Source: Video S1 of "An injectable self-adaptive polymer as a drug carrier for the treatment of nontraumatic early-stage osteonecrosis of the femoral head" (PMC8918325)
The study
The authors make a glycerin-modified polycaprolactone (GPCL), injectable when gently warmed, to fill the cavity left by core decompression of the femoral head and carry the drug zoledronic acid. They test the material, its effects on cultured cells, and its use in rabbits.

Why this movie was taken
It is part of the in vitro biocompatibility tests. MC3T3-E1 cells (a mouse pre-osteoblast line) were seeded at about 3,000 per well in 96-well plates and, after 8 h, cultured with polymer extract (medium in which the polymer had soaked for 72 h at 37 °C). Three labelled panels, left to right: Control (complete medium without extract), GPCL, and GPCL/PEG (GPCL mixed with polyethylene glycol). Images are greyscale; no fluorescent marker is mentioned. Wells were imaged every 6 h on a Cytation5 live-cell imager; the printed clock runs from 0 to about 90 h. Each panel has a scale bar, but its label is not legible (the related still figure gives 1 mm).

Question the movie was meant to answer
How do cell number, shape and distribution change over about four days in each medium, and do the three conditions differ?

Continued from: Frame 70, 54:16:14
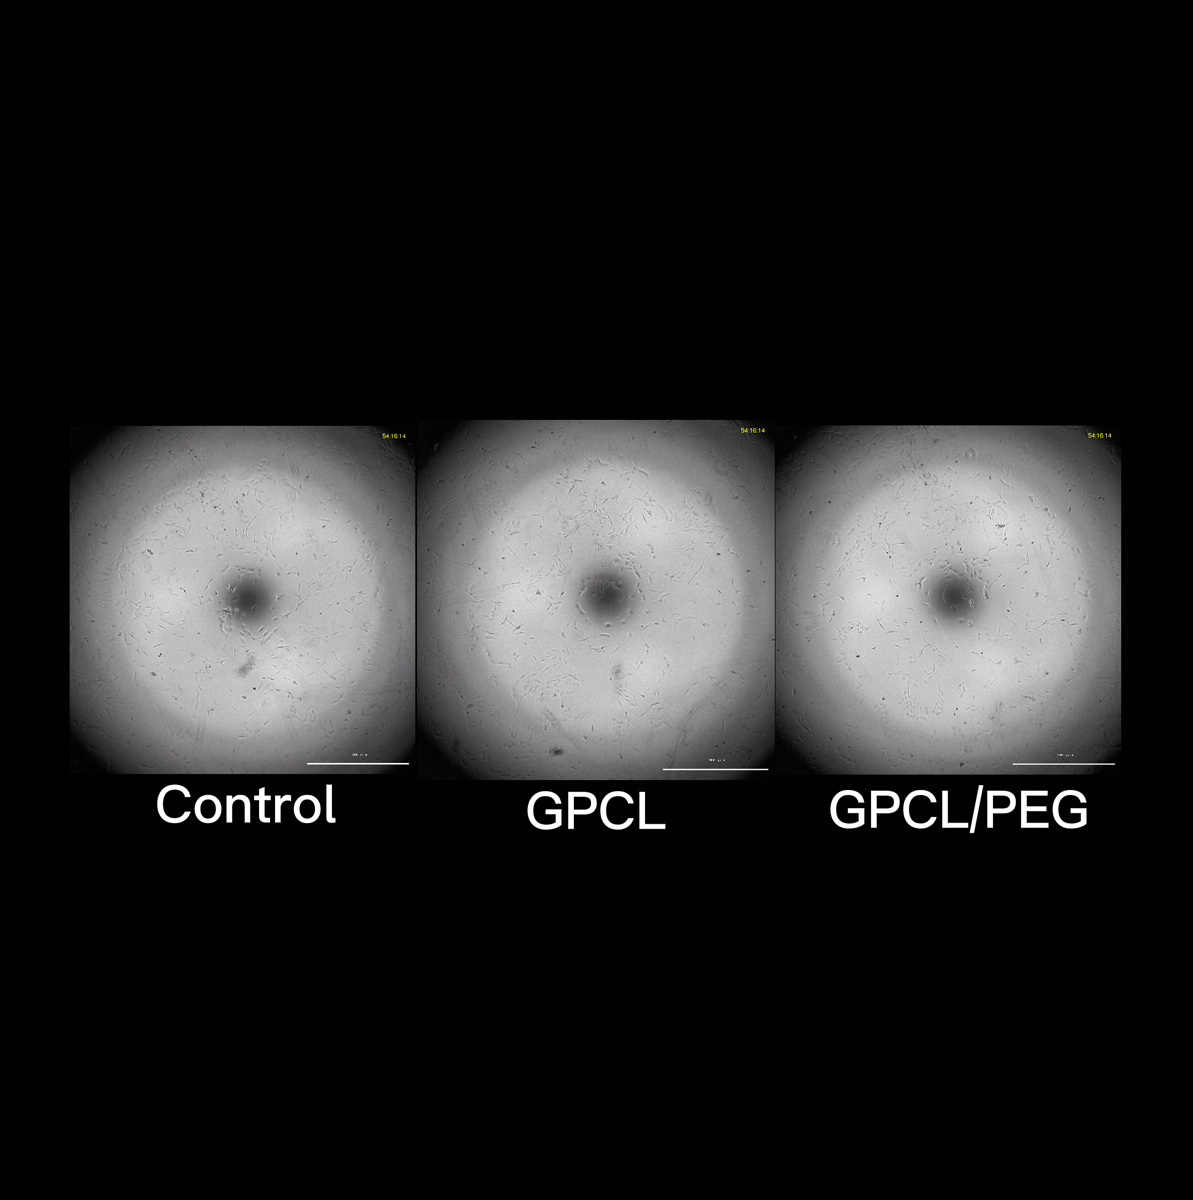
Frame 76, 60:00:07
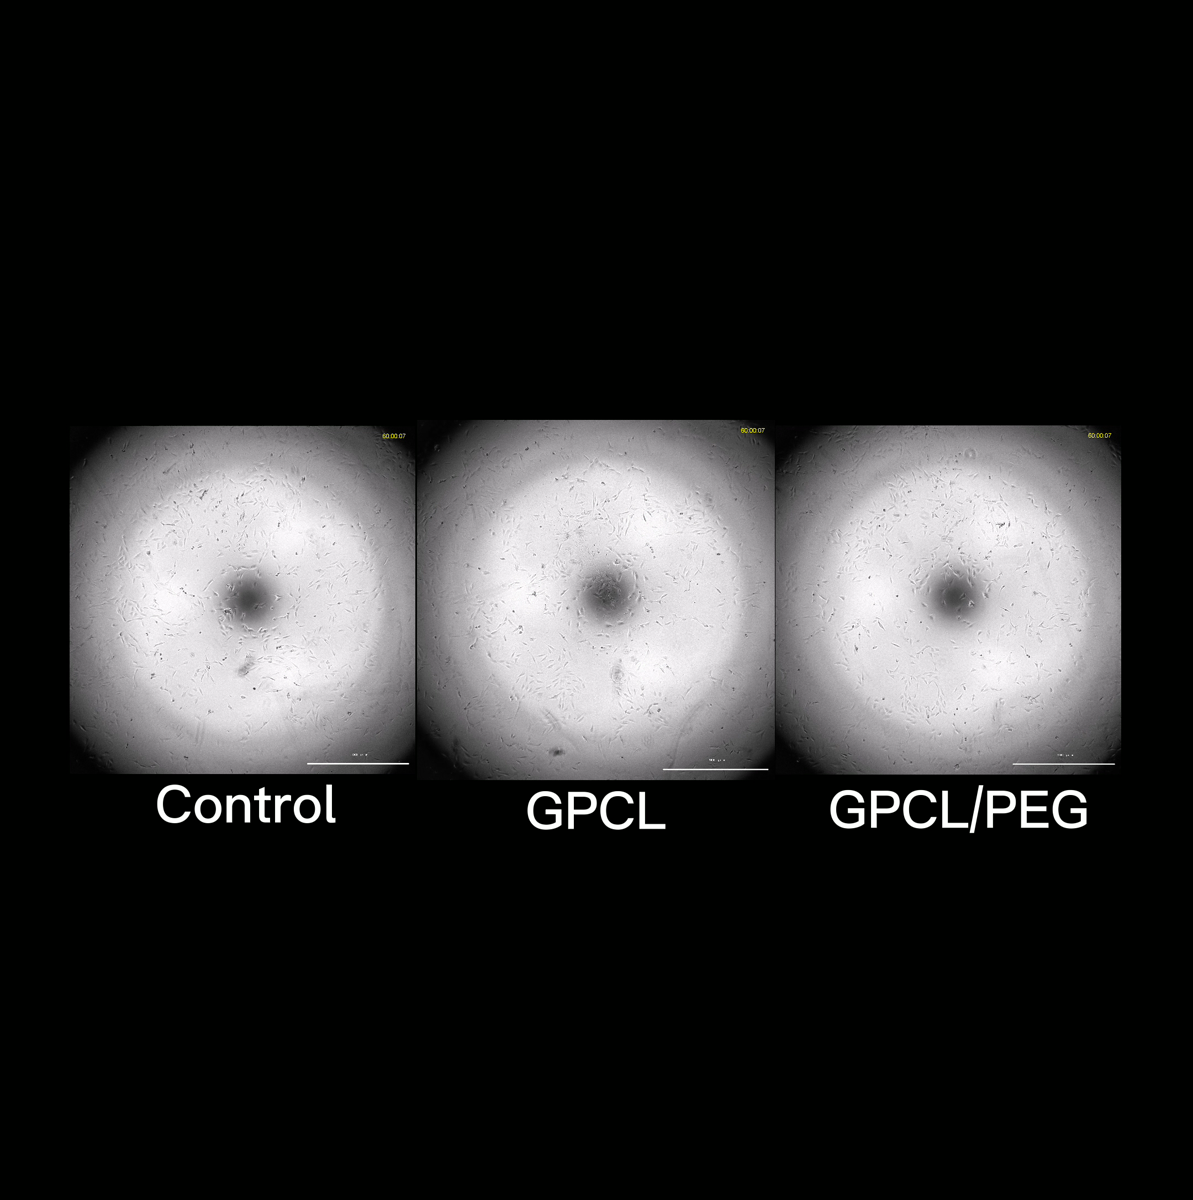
The pre-osteoblasts are becoming more numerous, by roughly 15 to 20% in each well since 54 h, although brighter illumination may reveal some previously hidden. GPCL cells are short again: the long or branched processes of 54 h give way to compact spindles like those at 42 h. The lengthening was therefore the transient state, and most cells remain polarised and apparently attached. They have probably pulled in their processes, as cells do when actomyosin contracts or around division, and fresh daughters would add short cells. Control cells shorten slightly too, so this need not be an effect of the extract.

The clearest local gain is at the GPCL well centre, where cells along its upper part give way to a crowded patch of short cells across it. Six hours is too short for division alone to produce this, so cells probably crawled in too. A few small dark bodies up and to one side could be rounded, dividing or dying cells.

Control's group beside the centre persists among more neighbours, as does the dark GPCL/PEG cluster. Spindles dominate every well, so neither extract shows widespread toxicity.

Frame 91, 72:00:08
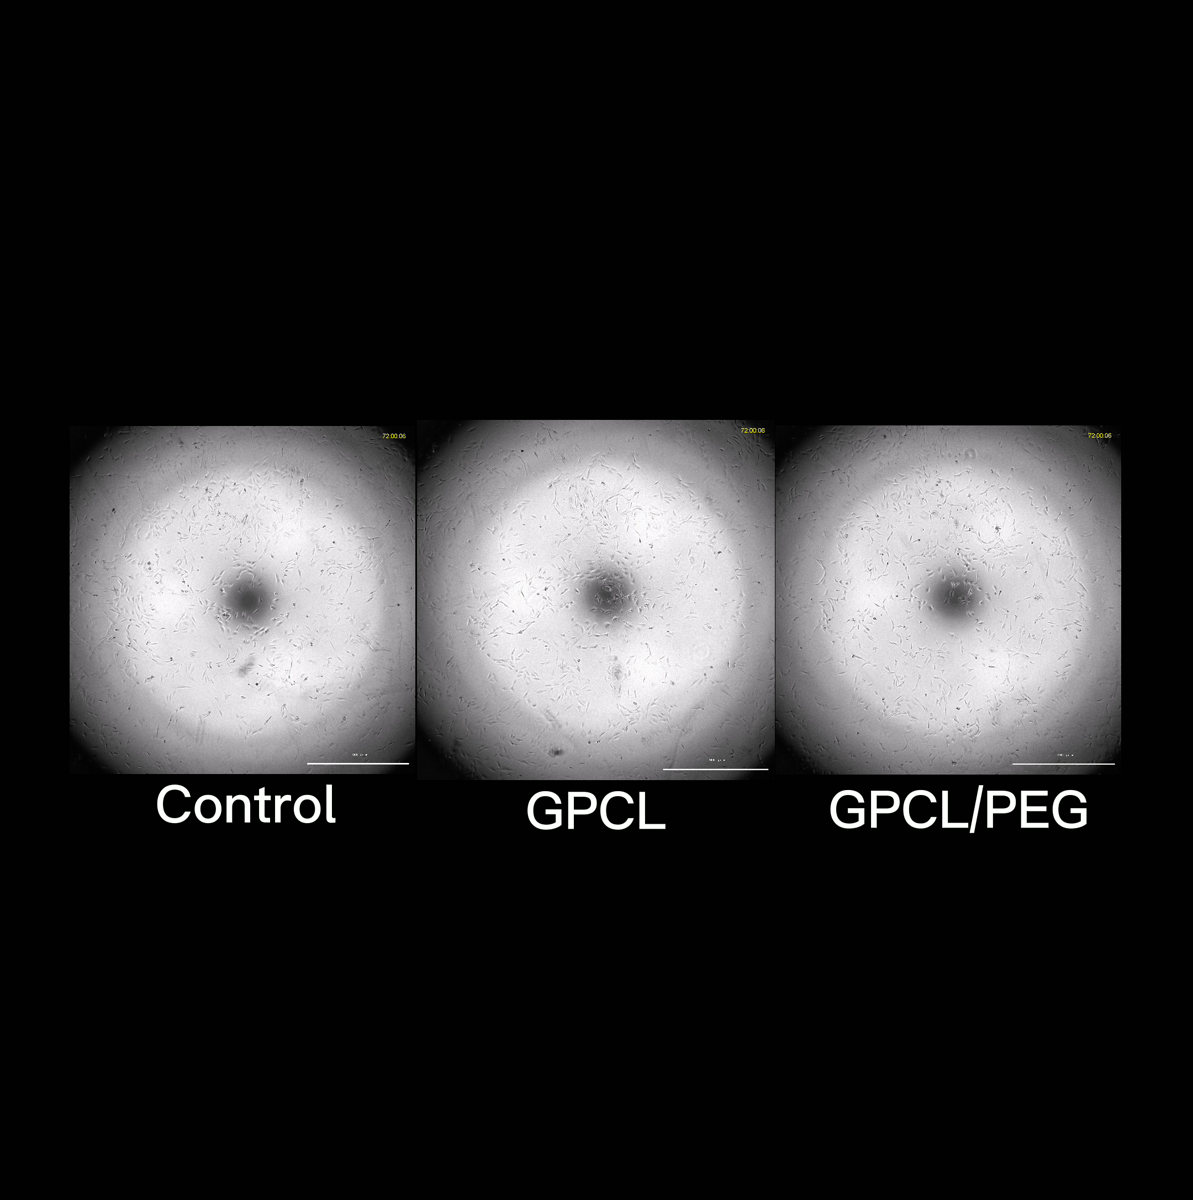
The pre-osteoblasts are still increasing in number while they keep crawling, so the wells look more populated but remain far from confluent. The gain since 60 h is largest in GPCL/PEG, about 20%, and smaller in control and GPCL; one field per well cannot tell faster division from immigration.

In GPCL/PEG, cells that mostly arched above the well centre at 60 h surround it by 66 h, and by 72 h a loose group lies across it. Spindles become denser in both halves, the sparser lower half gaining most. Migration must account for much of the regrouping at the centre, with division likely adding cells. Very long, thin cells, or cells touching end to end, appear at 66 h but are no longer distinct at 72 h, consistent with contacts and processes that last only hours. The dark cluster draws in its projections and becomes rounder without losing much area, so contraction fits better than cells leaving.

Some GPCL cells lengthen again in the upper part and beside the centre, so their length fluctuates without a steady drift toward rounding. Control cells gather around their centre too. All three populations stay mostly spindle-shaped and attached.

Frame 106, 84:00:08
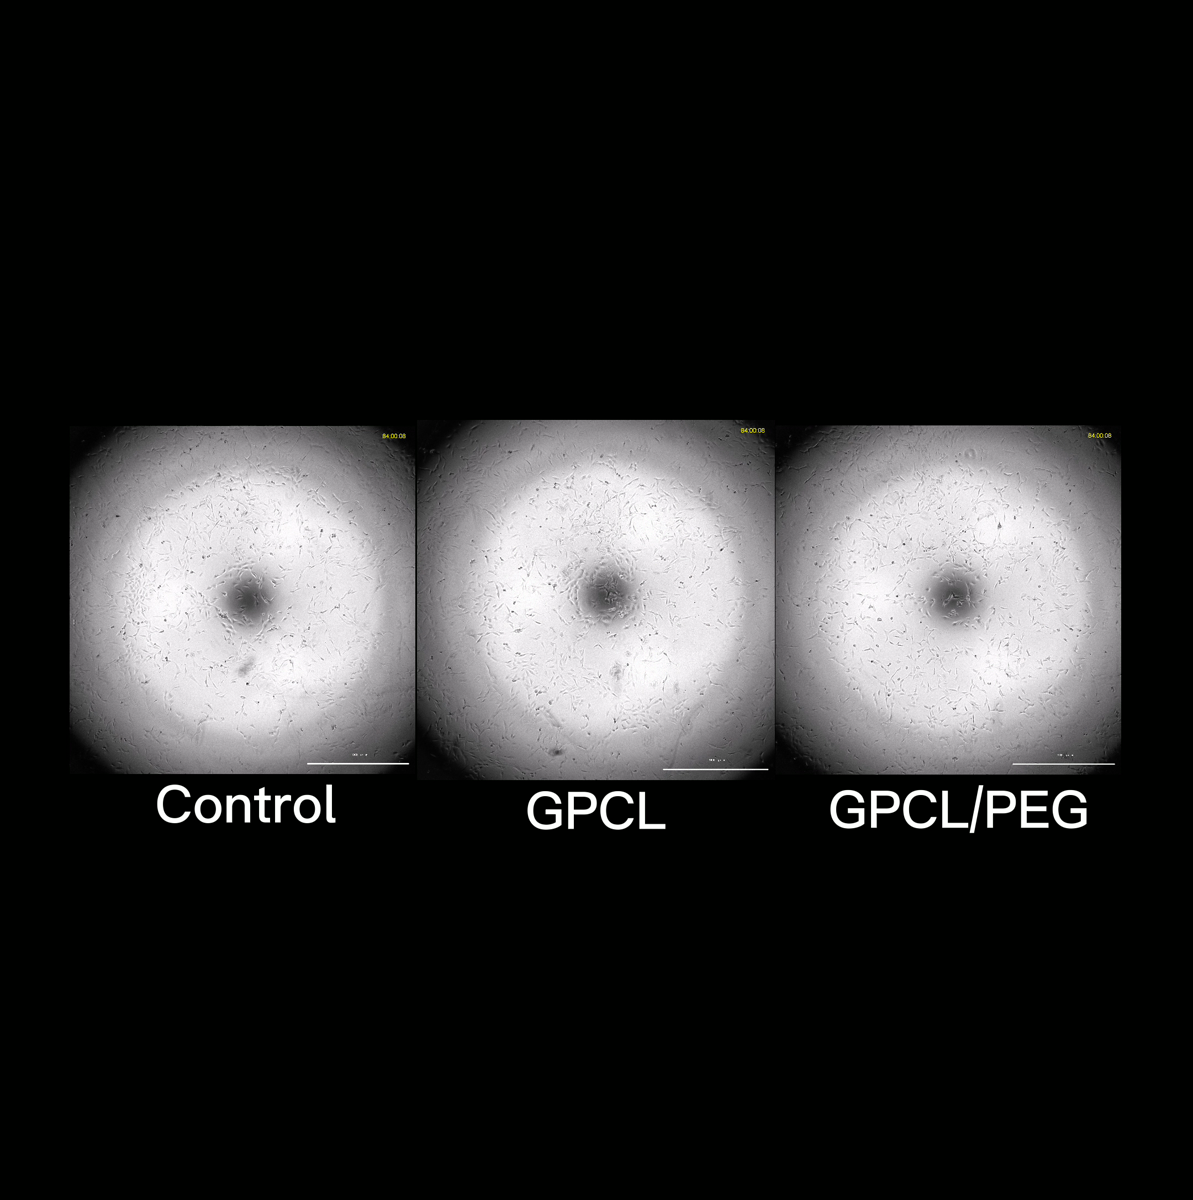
The pre-osteoblasts add roughly 15 to 20% more cells over these 12 h in every well, and a burst of compact dark bodies at 78 h accompanies the rise. These bodies increase in control, GPCL and GPCL/PEG alike, with a few small rounded cells just above the GPCL/PEG well centre. By 84 h there are fewer, and most are no longer where they were six hours earlier. Cells rounding up for mitosis and then respreading would fit, though brief contraction, loose dying cells or sharper focus at 78 h could contribute. Because control shares the burst, it is not a sign of toxicity from the extracts.

The dark GPCL/PEG cluster has become one smooth, drop-shaped body with bare plastic around it and spindles beyond. It covers about as much area as before, so it has probably compacted rather than dispersed, and it may now be dead or tightly contracted material.

Control cells crowd toward one side and around their centre, and GPCL cells above and beside theirs, while other areas stay open. Contact inhibition is therefore probably only local. Neither extract shows sustained rounding or loss, and growth appears broadly similar to control.

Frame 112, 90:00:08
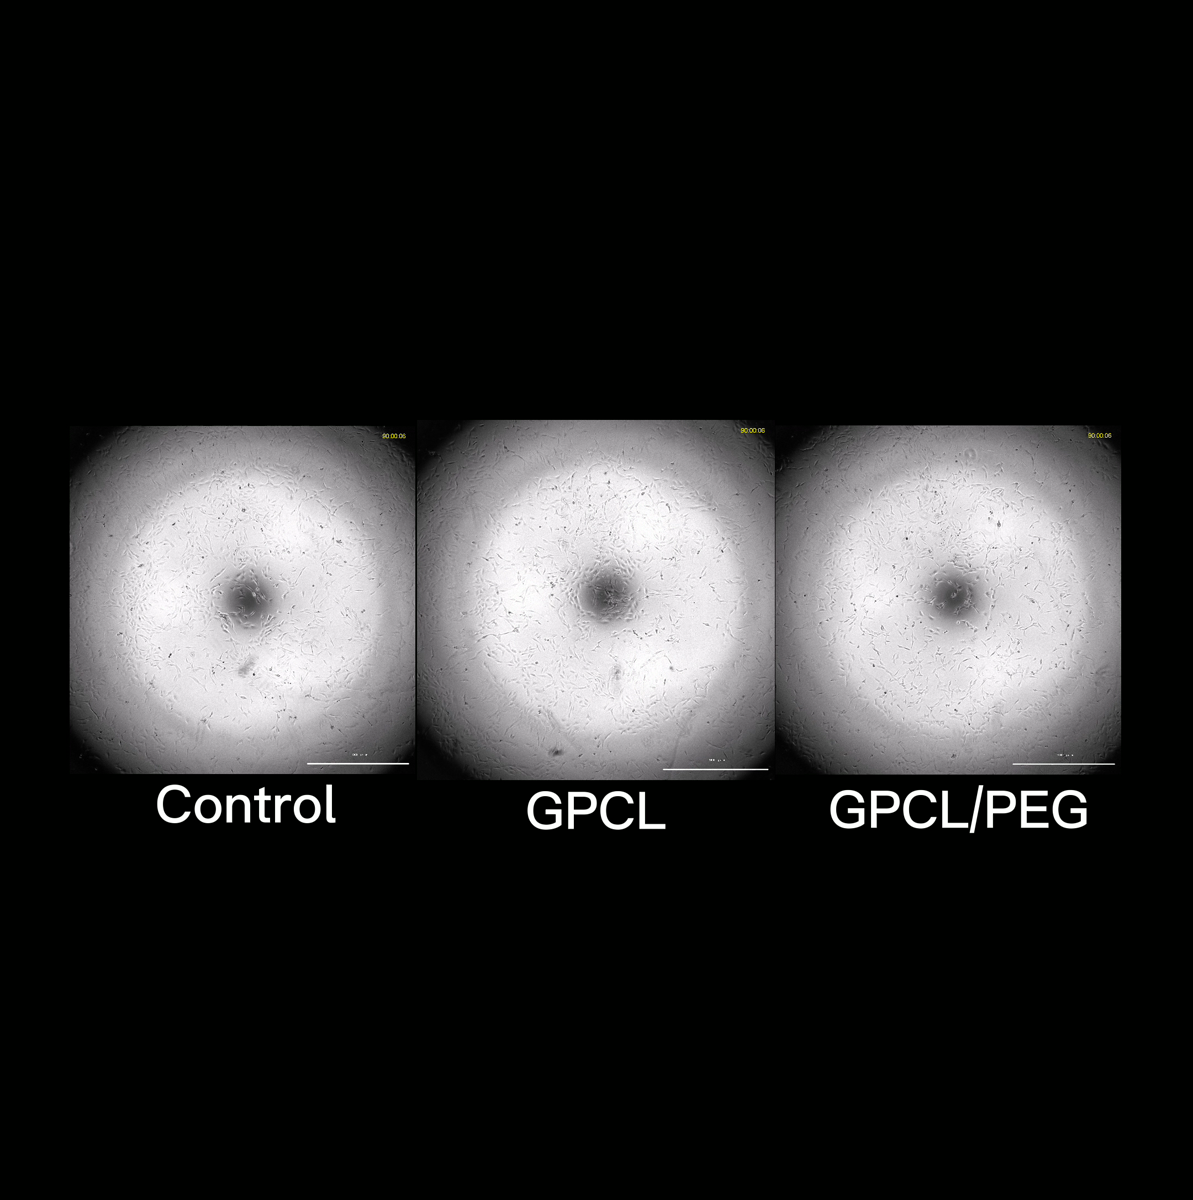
The pre-osteoblasts are still crawling and probably still dividing as the movie ends, with spindles locally crowded but no continuous layer. In GPCL/PEG, cells spread around the well centre at 84 h have regrouped by 90 h into a tighter band along its upper edge and a small hooked group within it, mainly by migration given the six-hour gap. Slender spindles also look denser above the centre. The compact dark body remains, now with smaller dark bodies beside it, perhaps rounded cells or debris. GPCL cells ring their centre closely, and control cells crowd around and beside theirs.

Cells that can be told apart have risen about threefold since the start in all three wells, an underestimate because touching cells merge. Doubling daily would give more than tenfold, probably close to confluence from this seeding, so net growth was slower, with a doubling time nearer two days. Control shares this, pointing to culture conditions rather than the extracts. Cells in both extracts stay attached, elongated and motile, so no gross toxicity is visible over four days; a modest growth difference would need replicate wells, and differentiation is not tested here.

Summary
MC3T3-E1 pre-osteoblasts grip proteins adsorbed to the plastic through integrins, pull against those contacts to spread and crawl, and divide under serum stimulation until crowding slows them. At 0 h, cells in all three wells were already attached, mostly single spindles with bare plastic between them. By 24 h they had rearranged into loose, patchy groups with only about a fifth more cells. From 24 to 54 h, groups formed and dispersed between images, so most contacts were probably weak and migration constant. Cells in the extracts, most clearly GPCL, were longer and thinner at 54 h and short again by 60 h. Numbers had roughly doubled by 72 h. Compact dark bodies peaked at 78 h in every well, and by 90 h spindles were denser still but not a continuous layer. Division probably supplied most of the lasting increase and migration most of the six-hour reshuffling, although no single division or track could be followed. A dark GPCL/PEG cluster stayed in place and drew in its arms, becoming a smooth compact body by 84 h.

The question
The movie answers this partly. Countable cells rise about threefold in all three media by 90 h (2.8 in control, 2.9 in GPCL, 3.1 in GPCL/PEG), an underestimate because touching cells merge. Most cells stay elongated and attached, and their distribution changes from scattered singles to shifting groups and then a denser but incomplete cover. Neither extract causes sustained rounding or detachment, and the brief rise in dark bodies also occurs in control, which argues against gross toxicity from soluble products. I see no consistent difference from control, but with one displayed field per condition, uneven illumination and merged cells, a modest growth difference could be missed. The movie does not test viability, differentiation, direct contact with the polymer or released drug.

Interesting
First, net growth is slow even in control: threefold or somewhat more in 90 h implies a doubling time nearer two days than one. A lag after seeding, lengthened cycles or balanced cell loss could explain this. I am fairly sure of the slow growth, not the cause. Nuclear counts, EdU labelling and a death dye would separate these.

Second, cells remain unevenly spread and gather around the well centre, most densely in GPCL. Seeding currents, local adhesion or directed migration could contribute; uneven contrast may exaggerate it. I am moderately sure of the pattern. In other work these cells crawl at about 0.45 to 0.6 µm per minute on grooved silicone (PMC7672072), enough to cover more than 150 µm between images. Imaging labelled nuclei every 10 minutes, with plates rotated after seeding, would test this.

Third, two brief events deserve a closer look: the lengthening at 54 h, clearest in GPCL, and the dark bodies at 78 h in all wells. The first follows a missed time point and coincides with dimmer light, so a handling disturbance is possible; the second could be a mitotic wave, cell death or a focus shift. Confidence is low. Replicate wells with live actin and cell-cycle reporters, with medium changes logged, would show whether the extract matters.

